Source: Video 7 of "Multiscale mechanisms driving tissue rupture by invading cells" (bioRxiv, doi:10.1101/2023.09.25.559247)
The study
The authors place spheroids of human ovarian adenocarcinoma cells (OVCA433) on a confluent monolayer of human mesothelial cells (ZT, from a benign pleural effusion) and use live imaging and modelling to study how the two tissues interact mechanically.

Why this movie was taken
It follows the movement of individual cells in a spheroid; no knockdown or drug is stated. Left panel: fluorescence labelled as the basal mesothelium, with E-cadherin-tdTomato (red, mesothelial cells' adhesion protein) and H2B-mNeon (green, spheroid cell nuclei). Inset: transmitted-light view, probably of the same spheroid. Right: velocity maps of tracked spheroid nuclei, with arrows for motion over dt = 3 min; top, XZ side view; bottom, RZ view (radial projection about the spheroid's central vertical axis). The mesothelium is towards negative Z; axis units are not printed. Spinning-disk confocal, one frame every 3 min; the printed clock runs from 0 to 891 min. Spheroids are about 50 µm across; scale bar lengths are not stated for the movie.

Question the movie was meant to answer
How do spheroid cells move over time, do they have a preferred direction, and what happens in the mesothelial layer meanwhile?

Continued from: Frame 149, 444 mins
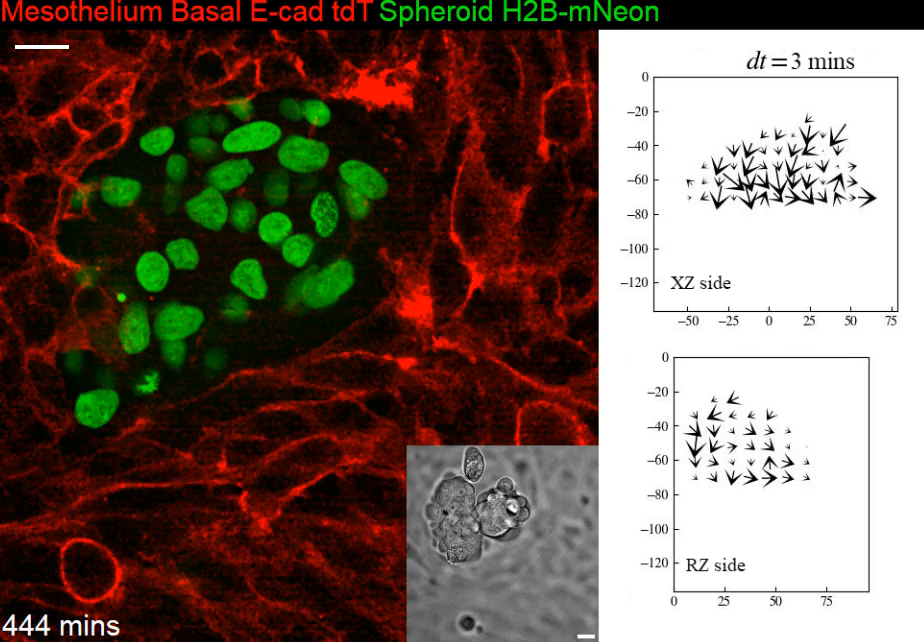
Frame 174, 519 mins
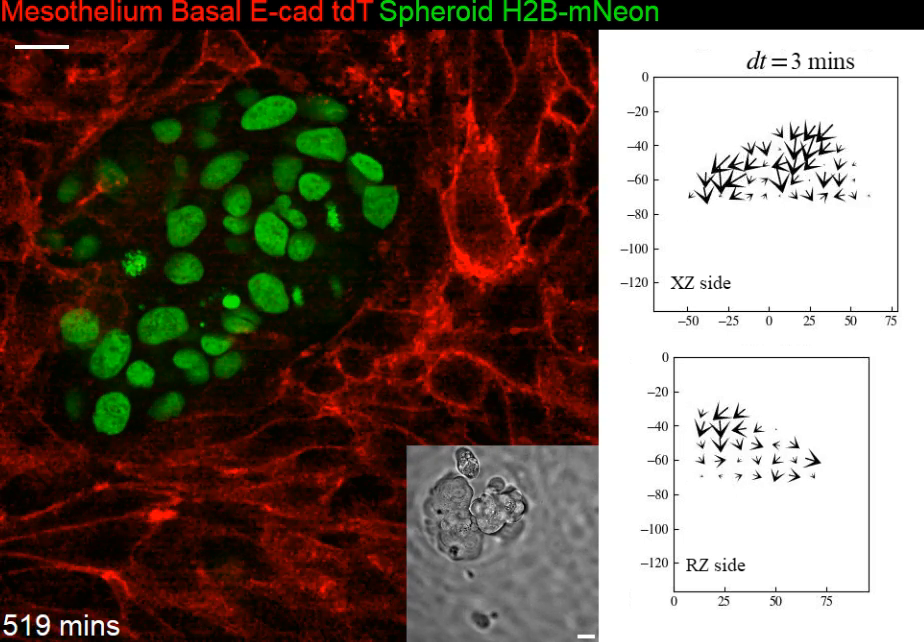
The cancer cells' foothold has become strongly proliferative. The edge nucleus that condensed earlier splits into two parallel chromosome masses at 471–474 minutes, about an hour after its chromatin first became speckled. A second basal nucleus condenses from 468, forms a plate by 507 and separates at 513–516. A third condenses from about 477 and still holds a plate-like mass at 516–519. The prophase-like nucleus seen at 444 is slower, condensed by 456 and still a plate at 519. Most cells therefore progress through mitosis in this crowded layer. One nucleus fares worse: a bright, lobed mass at 462 becomes bodies joined by a chromatin strand at 468, then compact fragments, probably death during or after a faulty division.

The mesothelium also proliferates. The distant rounded cell pinches into two by 453–456 and its halves flatten, and a round profile beside the opening elongates at 510 and is cleaved by 513. At the open rim, the contracted focus gives way to a broad, E-cadherin-rich cell, so that contraction was reversible or another cell moved in; the older focus breaks into puncta, suggesting membrane shedding or death.

Spheroid motion becomes mixed at 456–468, then upper nuclei resume inward, downward and sideways movement by 519. Basal outflow is weak and the foothold barely widens after about 460, so supply and spreading are not tightly coupled.

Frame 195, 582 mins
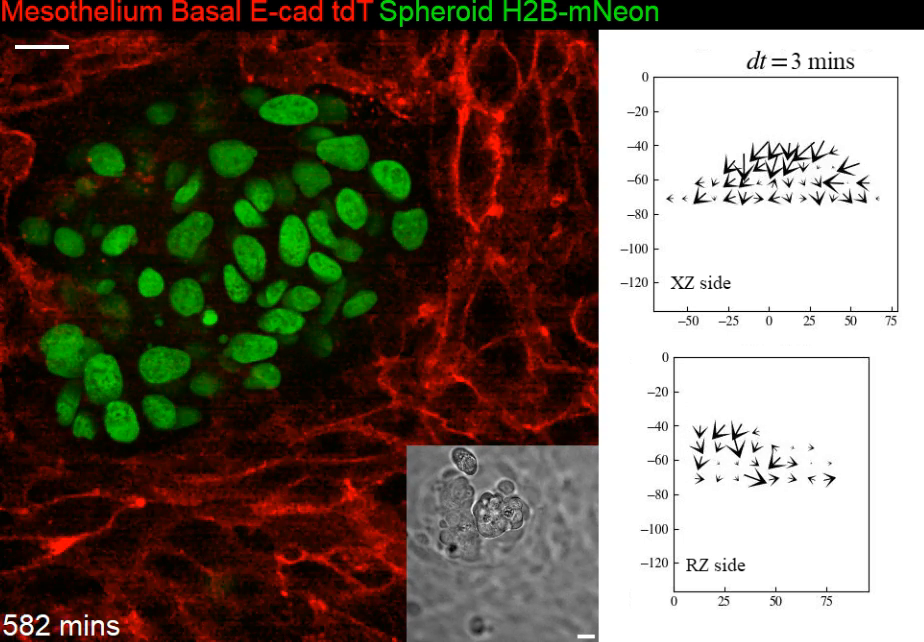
The cancer cells are now transferring material from the spheroid's height into a wider basal foothold. The upper nuclei keep moving inward and down, the highest tracked ones drop from about −30 to −40, and by 582 minutes the lowest row moves outward on both sides. The area spanned by basal nuclei grows by roughly 30% over the hour, after a long pause. In the inset, one lobe loses its sharp, bulging outline, probably as it flattens, while the other stays compact. Descent and basal spreading therefore look better coupled than I suggested at 519. Isolated long upward arrows are probably tracking errors.

More interphase nuclei crowd the basal plane, and the edge nuclei advance outward. Division adds some: one chromosome plate separates into parallel masses at 522 minutes whose nuclei enlarge by about 555, and the slower plate, still intact at 522, breaks up at 525–528 and leaves small nuclei, so its mitosis was delayed rather than blocked. One compact bright fragment persists, consistent with a dead cell.

Mesothelial strands within the less open side largely vanish. At the opposite rim, the broad E-cadherin-rich cell narrows into strands. The two small daughters of the latest mesothelial division do not both respread: one outline opens within minutes and the other shrinks by about 555, probably through retraction or compression by the advancing cells.

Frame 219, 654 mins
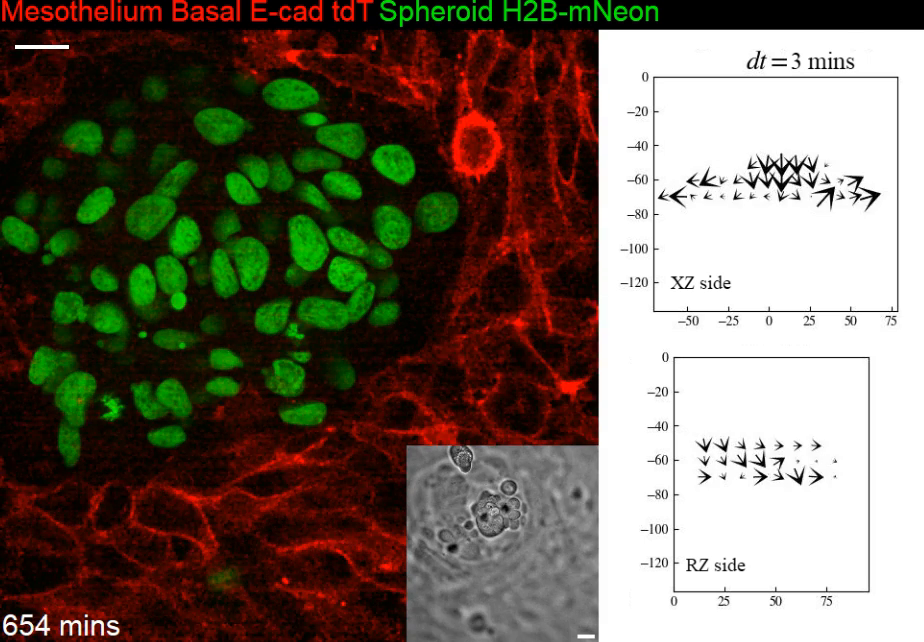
The spheroid is now collapsing into a spreading layer. Its flow changes from inward, down and sideways to a more symmetric pattern: nuclei near the axis descend, while the lowest ones move outward on both sides. The highest tracked nuclei drop from about −40 to −50, and in the inset the flattening lobe merges into a spread area, leaving a smaller compact cluster. Basal cell–matrix traction probably draws cells out of the core, though settling under tissue tension could contribute. The foothold widens most on the less open side, where the remaining E-cadherin rim disappears.

A basal cancer cell divides cleanly and quickly: its chromatin condenses by 597 minutes, forms a plate by about 624, separates into parallel masses by 630, and small daughter nuclei lie apart by 654. About half an hour from condensation to anaphase shows that the crowded layer does not by itself delay mitosis. Two other nuclei condense from 630–642.

At the opposite rim, an elongated mesothelial cell rounds quickly by 606, then tightens into an E-cadherin-rich ring with short, retraction-fibre-like spikes. Mitotic rounding or lost adhesion could explain this; no cleavage is visible yet.

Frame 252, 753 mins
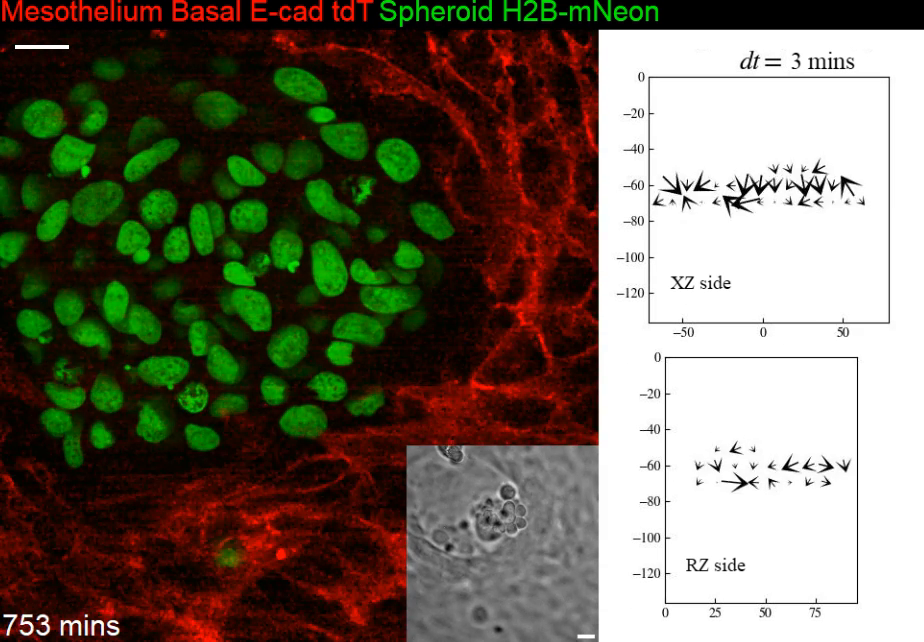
The spheroid's core is running out of height while its cells fill the basal foothold and divide there. Nuclei near the axis descend and many of the lowest move outward until about 738 minutes, briefly overlaid by a sideways drift at 687. By 753 motion is mixed, and only a few tracked nuclei remain near −50. Basal nuclei rise from about 42 to nearly 60, while the area they span grows only about 17%, with little advance toward the open rim; supply and proliferation probably exceed spreading. The colony now reaches the edge of the field, so its full size is not seen.

Division comes in a burst: at least four basal cells separate their chromosomes between 699 and 723 minutes, one at 699, two neighbours at 705 and one near the rim at 723, and their daughters respread. Other nuclei condense by 738–753. Crowding is clearly no general block to mitosis.

The mesothelial cell that had rounded at the rim divides: its E-cadherin ring elongates at 657 and is cleaved into two by 660, so that rounding was mitotic. The daughters stay small and become tailed and angular among thickening strands rather than spreading toward the cancer cells. Nearby borders gather into thicker cords, probably compacted or contracted. In the inset, rounded cells still cap the spheroid, perhaps those less attached.

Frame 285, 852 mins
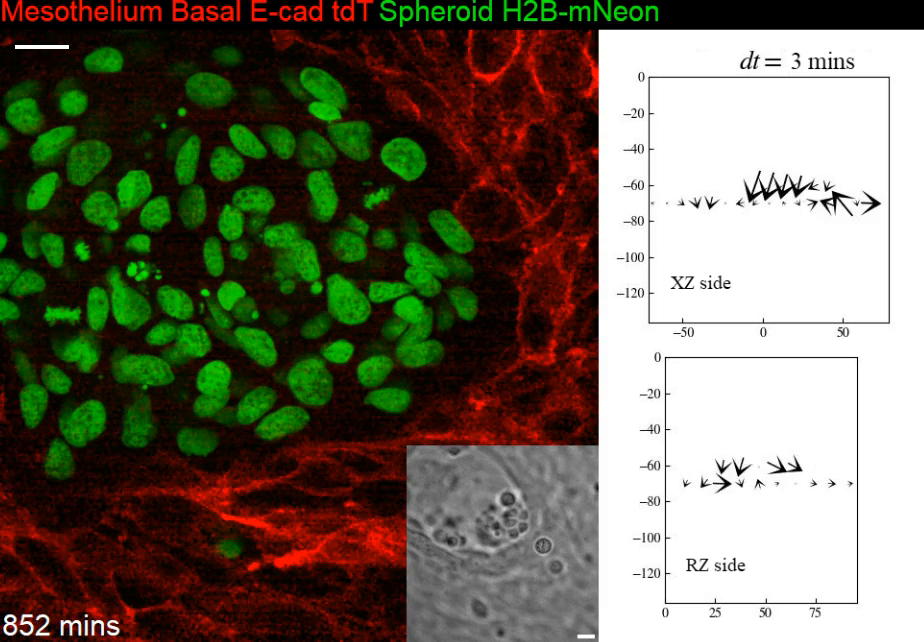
The cancer colony is now close to a flat layer, with the last of its height draining into the base. The tier of tracked nuclei near −50 is gone by 804 minutes, leaving most near −60 to −70. The upper nuclei still move mainly down at 819–852, while basal outflow is weak and irregular. The foothold edge nevertheless advances toward the corded mesothelial rim from about 828, so the stall I noted at 753 was temporary.

Cell turnover includes death as well as division. One edge nucleus condenses by 783, forms a plate by 801 and separates into parallel masses at 822. In contrast, a nucleus condensed by about 729 has held a plate since about 783 and still does at 852, far longer than its neighbours. Near the centre, irregular bright chromatin breaks into scattered round fragments from about 759. An elongated nucleus condenses at 768–786 and fragments by about 820, and a coarsely condensed mass at 834 falls apart into globules at 840. None of these three separates into daughters, so they probably die, by apoptosis or failed mitosis.

The mesothelial cords open into rounded outlines on one side. On the other, borders align parallel to the colony, perhaps under compression. Rounded cells still cap the colony, and two others lie outside it, possibly shed or rounded mesothelial cells.

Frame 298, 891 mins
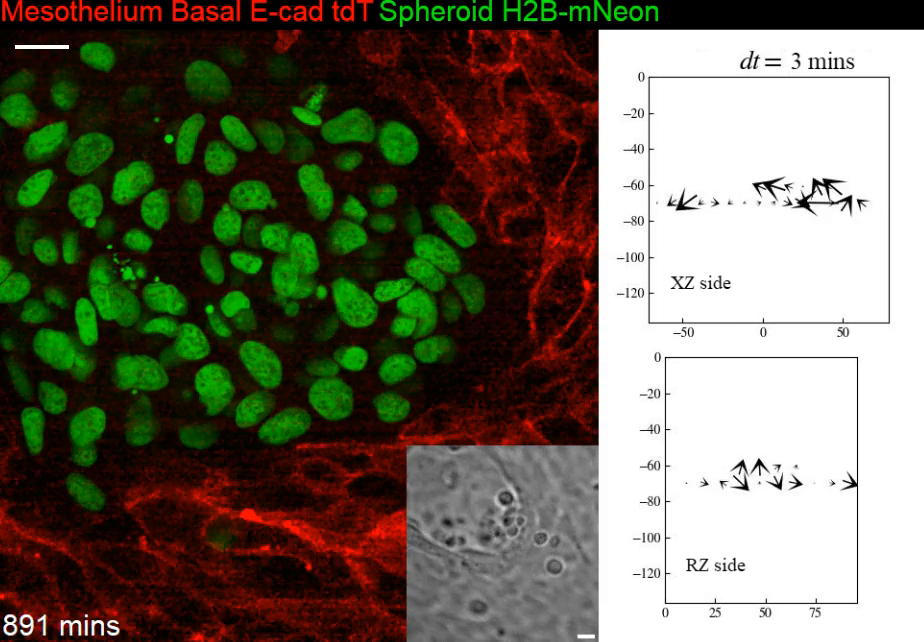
The spheroid has become an almost flat colony that still pushes into the sheet by the end of the movie. Upper nuclei descend only until about 858 minutes, then move mainly upward and sideways, while parts of the lowest tier move outward. With nothing tracked much above −60, the inward-and-down stream has probably run out of cells; the small upward motion could be local rearrangement or refocusing.

One edge nucleus lies against a round mesothelial profile at the rim. That profile elongates at 879 and is replaced from 882 by smaller, irregular outlines set farther back; it may be dividing like earlier rounded cells, or giving way to unlabelled cancer-cell protrusions or its own contraction.

Proliferation continues: one plate separates at 858, and the long-delayed plate separates at 870–873 and its daughters round up by 891. That cell took about two and a half hours from condensation to anaphase, so even a very slow mitosis can finish. Another edge nucleus becomes speckled by 870–873 and plate-like by 891. The central globules scatter into finer fragments, strengthening the case for death. The remaining cap loosens, with more round cells beside it, probably shed cells that never spread.

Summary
Ovarian cancer cells turn a compact spheroid into a spreading layer by entering the mesothelium at its base and drawing cells down from above. At 0–60 minutes the sheet is largely intact and spheroid motion mixed. By 117 minutes H2B-mNeon nuclei reach the basal plane, at two main sites by 156 that merge into an E-cadherin-poor opening by about 213. From 339 minutes upper nuclei move inward and down, those near the axis descend, and many of the lowest move outward. This stream falters around 390, 460 and 753 minutes but keeps resuming until height runs out. The highest tracked tier falls from about −20 to −60, and the area spanned by basal nuclei grows about sixfold from 213 to 891 minutes, leaving a broad, nearly flat colony. Meanwhile mesothelial borders retract, bundle and contract at the rim, and several mesothelial cells round up and divide. Basal traction by cancer cells probably drives spreading, helped by mesothelial retraction, but forces were not measured. Cancer-cell division adds nuclei throughout, while a few cells probably die.

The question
The movie answers this partly. Cancer cells do develop a preferred direction: early motion is mixed or shared sideways drift, with more downward motion by 117 minutes, then the radial maps show inward and downward flow above, with outward flow at the base (354, 444, 582 and 654). The flow is intermittent, and by 891 minutes only irregular motion remains. Meanwhile the mesothelium opens locally, loses its crossing strands and retreats unevenly (117, 213, 261, 444, 582 and 891). The association is clear, but cause is not: one spheroid, changing focus, possible tracking errors and no force or perturbation data cannot separate cancer-cell pushing from mesothelial retraction, or show whether mesothelial cells die.

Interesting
1. The descent comes in pulses, and the basal footprint hardly grows from about 460 to 530 minutes before widening quickly. Cells may jam in the core until basal spreading frees space, or contractility may fluctuate. Moderately sure of the pauses, unsure of the cause. Test with drift-corrected tracking of many spheroids, a myosin reporter and acute myosin inhibition.

2. Mesothelial cells divide beside or inside the opening (about 90, 96, 204, 297, 513 and 660 minutes), and cancer nuclei first sharpen next to the first pair. Mitotic rounding may loosen the sheet and offer entry points, and daughters may fail to respread there; but one cell far away also divides (453), so the timing could be chance. Confident of the shapes, unsure of any link. Test with a mesothelial nuclear label and mitotically arrested mesothelium. An E-cadherin-poor margin also precedes the cancer nuclei, so a cancer-cell membrane label is needed to see which tissue moves first.

3. Basal cancer-cell mitoses vary: most go from condensed chromatin to anaphase in about 30–60 minutes, one takes about 80 and another about 150, and several condensed nuclei end as fragments. Crowding could impair some divisions, but quick, clean neighbours argue against a general effect; intrinsic chromosome instability is another guess. Low-to-moderate confidence. Test by timing mitoses at different depths and crowding, with a death reporter and unconfined OVCA433 controls.

